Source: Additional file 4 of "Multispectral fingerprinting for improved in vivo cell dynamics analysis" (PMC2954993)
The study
The authors use chick embryos, mainly the cranial neural crest, to test multicolour fluorescent labelling and multispectral confocal imaging as ways to identify and track single cells in living tissue. Plasmids are injected into the neural tube lumen at about the 8-9 somite stage and electroporated into one side; embryos for time-lapse are re-incubated about 6 h before imaging.

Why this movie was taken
It applies the labelling to cells within the dense neural tube. Nuclei carry H2B-GFP (green), H2B-RFP (red) or both (yellow to orange where they overlap); colour reports which label a nucleus carries and in what proportion. Single panel: the apical (luminal) side is left, the basal side right. Frames are 5 min apart, about 5 h in total. No clock or scale bar is visible; each nucleus is about 10 µm. The exact axial level, and whether frames are single sections or projections, are not stated for this movie.

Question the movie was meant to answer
How do labelled cells behave within the neural tube over time, and can individual cells be followed by their colour?

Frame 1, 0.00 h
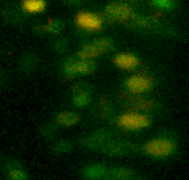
The chick neural tube wall is a pseudostratified epithelium: each progenitor spans from the lumen to the basal surface, and its nucleus sits somewhere along that thin cell. In vertebrate neuroepithelia generally, nuclei move basally in G1, replicate DNA away from the lumen, return apically in G2 and divide at the luminal surface. This interkinetic migration packs many nuclei into one layer at staggered depths, which makes neighbours hard to tell apart. Here each electroporated cell expresses H2B-GFP, H2B-RFP or both, bound to its chromatin. Because cells take up different plasmid doses, the ratio gives each nucleus a partial identity that daughters should inherit. The movie will test whether that identity survives movement and division.

At the start, labelled nuclei already lie at many apicobasal depths, as expected of unsynchronised progenitors. Several strong co-expressers sit toward the basal side, smooth-edged and mostly elongated along the apicobasal axis, which suggests interphase nuclei squeezed into slender cells. Others, including some dominated by H2B-GFP, lie nearer the lumen. No condensed plate or separating chromatin pair is clear. The dim, blurred nuclei are either weak expressers or out of focus, and the dark spaces probably hold unlabelled cells. Position alone cannot reveal which way any nucleus is travelling.

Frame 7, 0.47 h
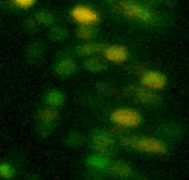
Nuclei are moving in opposite directions within the same epithelium, the behaviour expected if neighbouring progenitors are at different cell-cycle phases. An H2B-GFP-dominated nucleus travels about one nuclear diameter toward the lumen, fairly steadily until a pause in the last minutes, and becomes rounder and brighter; the dim mixed nucleus beside it also moves apically. A co-expressing nucleus on the basal side instead goes deeper, mostly in one quick early step, while the co-expressers flanking it shift slightly apically. Several nuclei share a small sideways and apical shift, probably tissue or stage drift, but drift cannot explain opposite motions.

The apical movers are probably in G2, driven by motors or actomyosin, and the basal mover in G1 or displaced by crowding; neither phase nor force is labelled. No condensed chromatin or division is evident. The strong co-expressers remain traceable, whereas overlapping dim nuclei toward the lumen rearrange too ambiguously to follow, and changes in brightness may partly reflect movement through focus.

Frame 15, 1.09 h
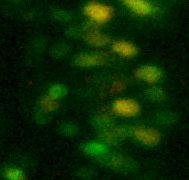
The nuclei now mostly make short, reversible moves rather than committed journeys. The uppermost strong co-expresser and the one just below it end basal of where they began, by roughly half a nuclear length, the second after slipping back from its deepest point. Another, deeper in the lower half, slides apically early, then returns most of the way as its outline shortens. In zebrafish retina, movement outside the brief premitotic run is largely random (PMC2791877), but whether neighbours' pushes cause it is disputed, since no direct momentum transfer between adjacent nuclei was found (PMC7538155). Crowding is therefore a possible, not an established, cause of these reversals. A sideways shift shared by most lower nuclei is probably drift.

The earlier apical mover dominated by H2B-GFP makes no further progress toward the lumen and does not condense or divide, weakening my G2 guess, though a long pause remains possible. It overlaps its mixed neighbour midway, yet their different H2B-GFP:H2B-RFP ratios let the pair be told apart again. Dim nuclei in the middle still merge ambiguously. The brightening basal co-expresser at the edge probably moves into focus.

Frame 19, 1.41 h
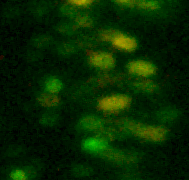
Nuclei are again passing one another in opposite directions, and two of these moves are more sustained than the earlier jitter. The strong co-expresser in the middle of the wall moves toward the lumen by nearly half a nuclear length, in small steps, lengthening along the apicobasal axis as if squeezed through a narrow passage. A paler co-expresser nearer the lumen moves basally by a similar distance, with its outline becoming rounder. Active G2 transport of the first is possible, but reciprocal displacement by crowding fits both. The uppermost co-expresser also reverses its basal shift, though its exit from view includes a drift along the tube shared by many nuclei.

A dim co-expresser converges on a bright neighbour until they overlap, so this pair is not dividing. The doubled basal nucleus at the edge is probably two overlapping cells, since no condensed chromatin precedes it. The luminal H2B-GFP-dominated nucleus separates from its mixed neighbour with its ratio intact, still without mitosis.

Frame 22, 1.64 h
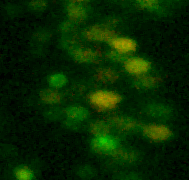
Neighbouring nuclei keep exchanging depth. The middle strong co-expresser continues toward the lumen, but most of this comes in one quick early step. It then slows and widens, as if its passage had opened, so steady G2 transport is not established. Below it, a dim H2B-GFP-rich nucleus moves apically by about half its length, while the bright H2B-GFP-dominated nucleus beside it moves basally, mostly at the end. Shared drift cannot produce opposite motions; reciprocal displacement in a crowded epithelium could.

The paler co-expresser reverses its earlier basal move and appears to slide apically, stretching and fading. A faint second nucleus appears on its basal side, probably a separate cell, so its later identity is less secure. The dim co-expresser that overlapped a bright neighbour separates again, and the long basal body resolves into a bright and a dim nucleus. Neither shows condensed chromatin, so these are probably overlaps coming apart, not divisions. The luminal H2B-GFP-dominated nucleus stays round and drifts slightly basally, further weakening an imminent mitosis.

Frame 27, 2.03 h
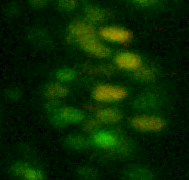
Crowding now accounts for most of the movement: the strong co-expressers reverse within minutes. The middle one slides a little further apically, then returns past its starting depth, so its earlier luminal run was not committed G2 transport. The two upper ones move mainly apically in the last ten minutes, one lengthening and the other shortening, consistent with deformable nuclei squeezed by neighbours. The lower basal one advances apically early, then stalls. A small shift along the tube is shared drift.

The dim H2B-GFP-rich nucleus between the upper pair moves apically about one nuclear length, a better candidate for directed migration, until it merges visually with a dim pair and becomes hard to trace. The luminal H2B-GFP-dominated nucleus instead shifts basally and elongates, making imminent mitosis still less likely. Near the lumen at the lower edge, a co-expresser gains an unequal second lobe; without visible condensed chromatin, this is probably overlap, although division cannot be excluded.

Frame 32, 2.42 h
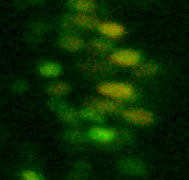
The H2B-GFP-dominated nucleus nearest the lumen resumes apical migration after more than an hour of pausing and slipping back. It inches forward, reverses briefly, then covers most of a nuclear length in the last ten minutes, brightening as it lengthens along the apicobasal axis. Its mixed neighbour drifts slightly basally, so shared drift cannot explain this. A late G2 approach is plausible again, but the nucleus is stretched rather than rounded and its chromatin is not visibly condensed, so mitosis is not yet indicated.

Label identity is changing too. In this nucleus and in the bright H2B-GFP-dominated one deeper in the wall, H2B-RFP rises from about 0.2 to nearly 0.4 of the H2B-GFP signal, while the middle co-expresser keeps its ratio. H2B-RFP is probably still accumulating or maturing in these two cells, so colour is not a fixed tag.

Mid-wall, an H2B-GFP-rich nucleus appears to move basally by nearly its own length beside a dim co-expresser, leaving a faint nucleus behind; overlap makes its identity uncertain. The lower basal co-expresser moves apically by about a third of its length as the middle one edges basally. In the upper dim cluster, one elongated body resolves into two nuclei; without visible condensation, these are probably overlapping cells rather than sisters.

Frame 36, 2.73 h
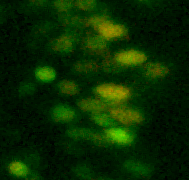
Directed apical migration now looks most likely near the lumen, while deeper nuclei keep trading places. At the lower edge, a compact co-expresser advances steadily toward the lumen by over half its length. Nearby nuclei do not share the motion, so a G2 approach is plausible. It is now a single smooth oval, which supports overlap over division for its earlier second lobe. The luminal H2B-GFP-dominated nucleus gains only about a quarter length, jittering, and stays a compact oval without clear rounding or condensation; its mixed neighbour slides basally.

Mid-wall, the dim H2B-GFP-rich nucleus continues basally as the dim co-expresser beside it moves apically. The bright H2B-GFP-dominated nucleus below travels basally by about two-thirds of its length, its H2B-RFP share still climbing, as the lower basal co-expresser continues apically by roughly two-fifths of its length. That co-expresser has now moved apically since about 2.2 h with little reversal, more persistent than jitter, so G2 migration is a fair guess. Sustained basal travel of the other could be G1 return or displacement; no division was seen to precede it. The second upper co-expresser moves apically, then reverses past its start, as passive jostling would predict. The bright-dim pair at the top converges, so it is not dividing.

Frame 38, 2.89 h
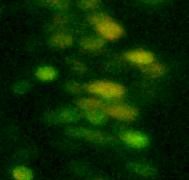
The clearest directed movement is now toward the basal surface. The bright H2B-GFP-dominated nucleus travels steadily that way by just over half its length, extending its earlier run, and in the upper wall the second strong co-expresser also goes basally by about two-fifths of its length. The middle and lower basal co-expressers slip apically, so drift cannot explain this. Such persistence is more suggestive of G1 return than brief jitter was, but a push from crowded neighbours remains possible and no division was seen to precede either run. The dim H2B-GFP-rich nucleus in between reverses its basal run and rounds up, as passive displacement would allow.

Near the lumen, the compact co-expresser at the lower edge stops advancing and ends slightly basal, weakening my suggestion of a G2 approach. The H2B-GFP-dominated nucleus steps basally and back, with no net progress or visible condensation. The mid-depth H2B-GFP-rich nucleus dims and gains an apical extension, either squeezing through a gap or overlapping another cell. The uppermost pair still overlaps. The basal H2B-GFP-dominated nucleus remains traceable because it moves smoothly and has less H2B-RFP than the strong co-expressers, although that share has risen since the start from undetectable to nearly half its H2B-GFP signal.

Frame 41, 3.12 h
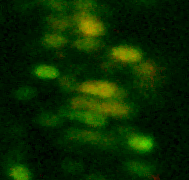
The upper epithelium now dominates the movement. The two upper strong co-expressers travel toward the lumen by roughly half a nuclear length or more, the uppermost in steps throughout the interval and the second only after 2.97 h. The middle and lower basal co-expressers follow by much less, so part of the motion is probably shared tissue drift, but drift alone cannot explain the upper pair's lead. Directed G2 migration is possible, though their earlier reversals make crowding a fair alternative. The lower basal co-expresser gains only about a quarter length, yet it again moves apically and has hardly reversed since about 2.2 h, making it a stronger candidate for G2 migration than the faster upper pair.

The bright H2B-GFP-dominated nucleus jumps basally in the first five minutes, then slips partly back as its neighbours shift apically. Its overall basal run survives, consistent with G1 return, but the slip fits passive pushing too.

The luminal H2B-GFP-dominated nucleus makes no net progress and lengthens along the apicobasal axis instead of rounding, which argues against imminent mitosis. Two dim upper nuclei merge visually and then separate again without visible condensation, probably overlap rather than division. The strong co-expressers stay traceable, while the dim mid-wall H2B-GFP-rich nuclei remain ambiguous.

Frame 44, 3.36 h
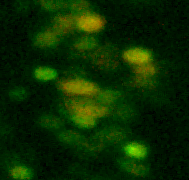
Two neighbouring mid-wall co-expressers now make the most coherent apical run recently seen. Each moves toward the lumen by about two-thirds of a nuclear length between 3.12 and 3.36 h. The basal end of the upper nucleus retreats too, so this is translocation rather than stretching. The luminal H2B-GFP-dominated nucleus barely moves, while the second strong co-expresser from the top slides basally by nearly half its length, so shared drift cannot explain the run. For the lower nucleus this is the fast phase of an apical run sustained since about 2.2 h, which favours G2 transport; the upper one has reversed before, so a push from crowded neighbours remains possible for it.

The run uncovers a dim H2B-GFP-rich nucleus at the upper one's basal end. Its ratio differs and no chromatin condenses, so it is probably a separate cell, not a daughter. The lower co-expresser now overlaps both a paler co-expresser and an H2B-GFP-rich neighbour that shortens and rounds; their ratios only partly distinguish the three.

The bright basal H2B-GFP-dominated nucleus slips apically by roughly a third of its length, further weakening G1 return as the sole explanation for its basal run. No mitosis is visible.

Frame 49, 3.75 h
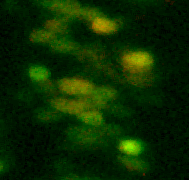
The compact co-expresser at the lower edge resumes apical migration, covering at least a nuclear length in small and large steps until it leaves view on the lumen side. No other nucleus moves as far that way except one dim cell, so drift cannot explain it. This revives the G2 approach I had weakened when it stalled, though any division would now be out of sight.

Deeper nuclei again pass one another. The uppermost co-expresser moves basally by about half its length by 3.52 h, then holds, while the dim H2B-GFP-rich nucleus beside it slides steadily apically by about its own length and elongates, probably squeezing through a narrow passage. Mid-wall, the lower co-expresser continues apically as its H2B-GFP-rich neighbour slips basally, so the overlapping pair separates, with distinguishable ratios. The upper partner of the earlier paired run stalls, which argues against a lasting group push.

The luminal H2B-GFP-dominated nucleus gains a quarter length late and rounds, without visible condensation.

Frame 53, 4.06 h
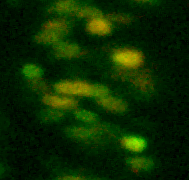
Mid-wall nuclei continue to pass one another. A mixed nucleus emerges from beneath the lower mid-wall co-expresser and slides steadily toward the basal surface by about half its length, elongating as if squeezed between neighbours. The co-expresser itself ends about a third of its length closer to the lumen, mostly in late steps. The elongated body seen here at 3.75 h was therefore probably two overlapping nuclei. The emerging nucleus has the lower H2B-RFP share of the paler co-expresser that lay on the luminal side at 3.12 h, while the apical one has the higher share of the runner; the two have probably exchanged depth while overlapped. With no visible condensation and at mid-depth, sister separation is unlikely. G1 return could carry the basal mover, but reciprocal displacement fits equally well, and the gap opening between them probably holds an unlabelled cell.

The second upper co-expresser moves apically until 3.91 h and then slips back slightly, peeling away from its dim neighbour, which drifts basally; such a reversal favours crowding over committed G2 transport. The luminal H2B-GFP-dominated nucleus gains roughly a third of its length, mostly early, again without mitosis. The bright basal H2B-GFP-dominated nucleus only jitters. Strong nuclei stay traceable, but the dim upper pair merges again.

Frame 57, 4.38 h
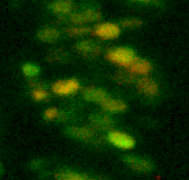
A progenitor now divides, the first convincing mitosis in this movie. The lower mid-wall co-expresser moves apically and rounds up by 4.14 h, then condenses into a narrow, bright, oblique bar at 4.22 h, probably a metaphase plate seen edge-on. By 4.30 h it has split into two compact masses roughly perpendicular to the bar, and by 4.38 h these lie nearly a nuclear diameter apart: anaphase to early telophase. They separate mainly along the tube, near the depth of the luminal H2B-GFP-dominated nucleus, so both daughters probably remain at the apical side. Their similar H2B-GFP:H2B-RFP ratios support inheritance of the label.

This cell's long apical run, under way by about 2.2 h and fastest around 3.12 to 3.36 h, was therefore probably G2 migration, although it was hidden by overlapping neighbours for part of the way. Its upper partner also shortens to about two-thirds of its length and brightens, so its chromatin is probably condensing, though separation from an H2B-GFP-rich neighbour contributes. The basal H2B-GFP-dominated nucleus returns apically by about half a length, weakening G1 return further.

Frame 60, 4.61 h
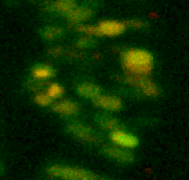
A second progenitor divides beside the first. The upper partner of the apical pair becomes a compact, bright oblique bar at 4.45 h, close in size to the first cell's plate and probably a prometaphase or metaphase plate, then moves toward the lumen and looks rounder at 4.53 h, perhaps as the plate tilts. By 4.61 h two compact, bright masses of similar H2B-GFP:H2B-RFP ratio lie almost a nuclear length apart, mainly along the tube and roughly perpendicular to the earlier bar, consistent with anaphase or telophase. Its run to 3.36 h was therefore probably G2 migration like its partner's, and its stall a pause rather than a failed push.

The first daughters dim and enlarge as their chromatin decondenses. They draw together until 4.53 h; then one appears to move basally by over half a nuclear length while its sister stays near the lumen, perhaps starting G1 return, though their close contact makes identity less certain. The luminal H2B-GFP-dominated nucleus fades without visible mitosis, probably leaving focus before a new daughter covers its place. The second upper co-expresser moves basally and merges visually with its neighbour.

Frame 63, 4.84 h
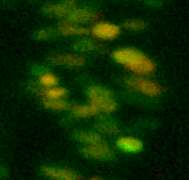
The first division's daughters are now leaving the division site at different rates, as early G1 sisters might. The leading daughter travels steadily toward the basal surface by about three-quarters of a nuclear length, reaching the mid-wall H2B-GFP-rich pair. Its sister follows by roughly half a length, less evenly, and widens. Continued basal movement strengthens my G1-return reading, although crowding could contribute and part of the motion may be drift.

The second division's daughters draw closer, as the first pair did after anaphase. They remain compact while the lower one dims and broadens, consistent with late telophase and unequal progress in chromatin decondensation, or different focus. A faint H2B-GFP-dominated nucleus is uncovered beside the upper daughter, probably the earlier luminal nucleus, so it seems not to have divided.

Deeper in the wall, a dim nucleus slides steadily apically by about two-thirds of its length as the bright H2B-GFP-dominated one edges basally. The mid-wall pair merges visually, again limiting dim-cell tracking.

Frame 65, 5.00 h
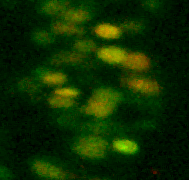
The second division's daughters now leave mitosis and begin moving away from the lumen, as the first pair did. Both change from compact masses into slender nuclei elongated along the apicobasal axis, probably as chromatin decondenses and the nuclei are squeezed into thin cells. The lower sister moves basally by nearly half a nuclear length, the upper by about a quarter. Deeper nuclei move apically, so shared drift cannot explain this; early G1 return is likely, helped perhaps by crowding. The first division's leading daughter also continues basally but merges visually with the mid-wall H2B-GFP-rich pair, while its sister lags beside the newer daughters.

In the upper wall, the second co-expresser slides apically by about half its length and separates from its neighbour. The pair's different H2B-GFP:H2B-RFP ratios show distinct cells uncovering, not sisters. Two dim lower nuclei instead converge into one rounded outline. The bright basal nucleus began without detectable H2B-RFP and now carries about two-thirds as much H2B-RFP as H2B-GFP signal, so its identity rests on continuous tracking rather than a constant ratio. Colour therefore helps follow strong nuclei through crowding and division, but it can change within hours and does not resolve every dim cell.

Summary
The chick neural tube wall is a pseudostratified epithelium of slender progenitors. Their nuclei occupy different depths and, in vertebrate neuroepithelia generally, reach the apical side to divide. Until about 3.1 h, labelled nuclei mostly passed one another in short, often reversed moves, with a few longer runs in either direction, and no convincing mitosis. Crowding may explain much of this, because shared drift cannot produce opposite motions, but no force was measured.

One exception was a lower basal co-expresser that moved apically almost without reversal from about 2.2 h, covering about two nuclear lengths by 3.36 h, a little of it shared drift. Its upper neighbour joined the fastest phase between 3.12 and 3.36 h, then paused. The lower condensed into a probable metaphase plate at 4.22 h, split by 4.30 h and separated its chromatin mainly along the tube by 4.38 h. The upper formed a similar bar at 4.45 h and had divided by 4.61 h. These runs were therefore probably G2 migration, although the phase is unlabelled. The first daughters then moved basally at different rates, and by 5.00 h the second pair had elongated and begun to follow, consistent with early G1 return. Strong nuclei in the basal half kept trading places.

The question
The movie answers partly. Labelled progenitors exchange depth, reverse, approach the apical side and divide there; 2.2 to 5.00 h shows this sequence best. The H2B-GFP:H2B-RFP ratio helps follow strong expressers through contact, and both divisions (4.30 to 4.61 h) give sisters of similar ratio.

Colour alone is not enough, and it is not constant. The bright basal H2B-GFP-dominated nucleus starts without detectable H2B-RFP and ends with about 0.7 as much H2B-RFP as H2B-GFP signal; the luminal H2B-GFP-dominated one rises from about 0.2 to 0.5 by about 3.3 h, then slips back. The middle co-expresser stays near 1.1 to 1.2 until it condenses, so a change in display gain is unlikely. H2B-RFP probably accumulates or matures later in some cells. Both nuclei were followed by continuous position and by having less H2B-RFP than strong co-expressers. The two dividing cells have similar ratios, so telling them apart also relies on position. Dim nuclei merge ambiguously, as at 4.06 and 5.00 h, and movement through focus changes brightness. Two divisions are too few to measure label inheritance or cell-cycle timing.

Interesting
1. Two adjacent co-expressers of similar ratio migrated together and divided about 20 min apart. They could be related cells with synchronised cycles, or coincidental neighbours; their earlier separation and unseen origin leave my confidence low. Longer lineage imaging with a PCNA or FUCCI reporter would test this.

2. The first sisters drew together after anaphase, then moved basally unequally, one lagging near the newer daughters. The difference is fairly clear, its cause unknown. Unequal inheritance of the basal process, different fates or local crowding could explain it. Membrane labelling, a Tis21 reporter and later neuronal staining could separate these.

3. The luminal H2B-GFP-dominated nucleus stayed near the lumen for hours, repeatedly advanced and alternately lengthened and rounded, yet showed no division before its identity became uncertain around 4.6 h. It could be in prolonged G2, in G1 and held apically by crowding, or leaving the cycle. I am moderately sure it lingered but not why. A cell-cycle reporter, an apical-surface marker and volumetric imaging would help.

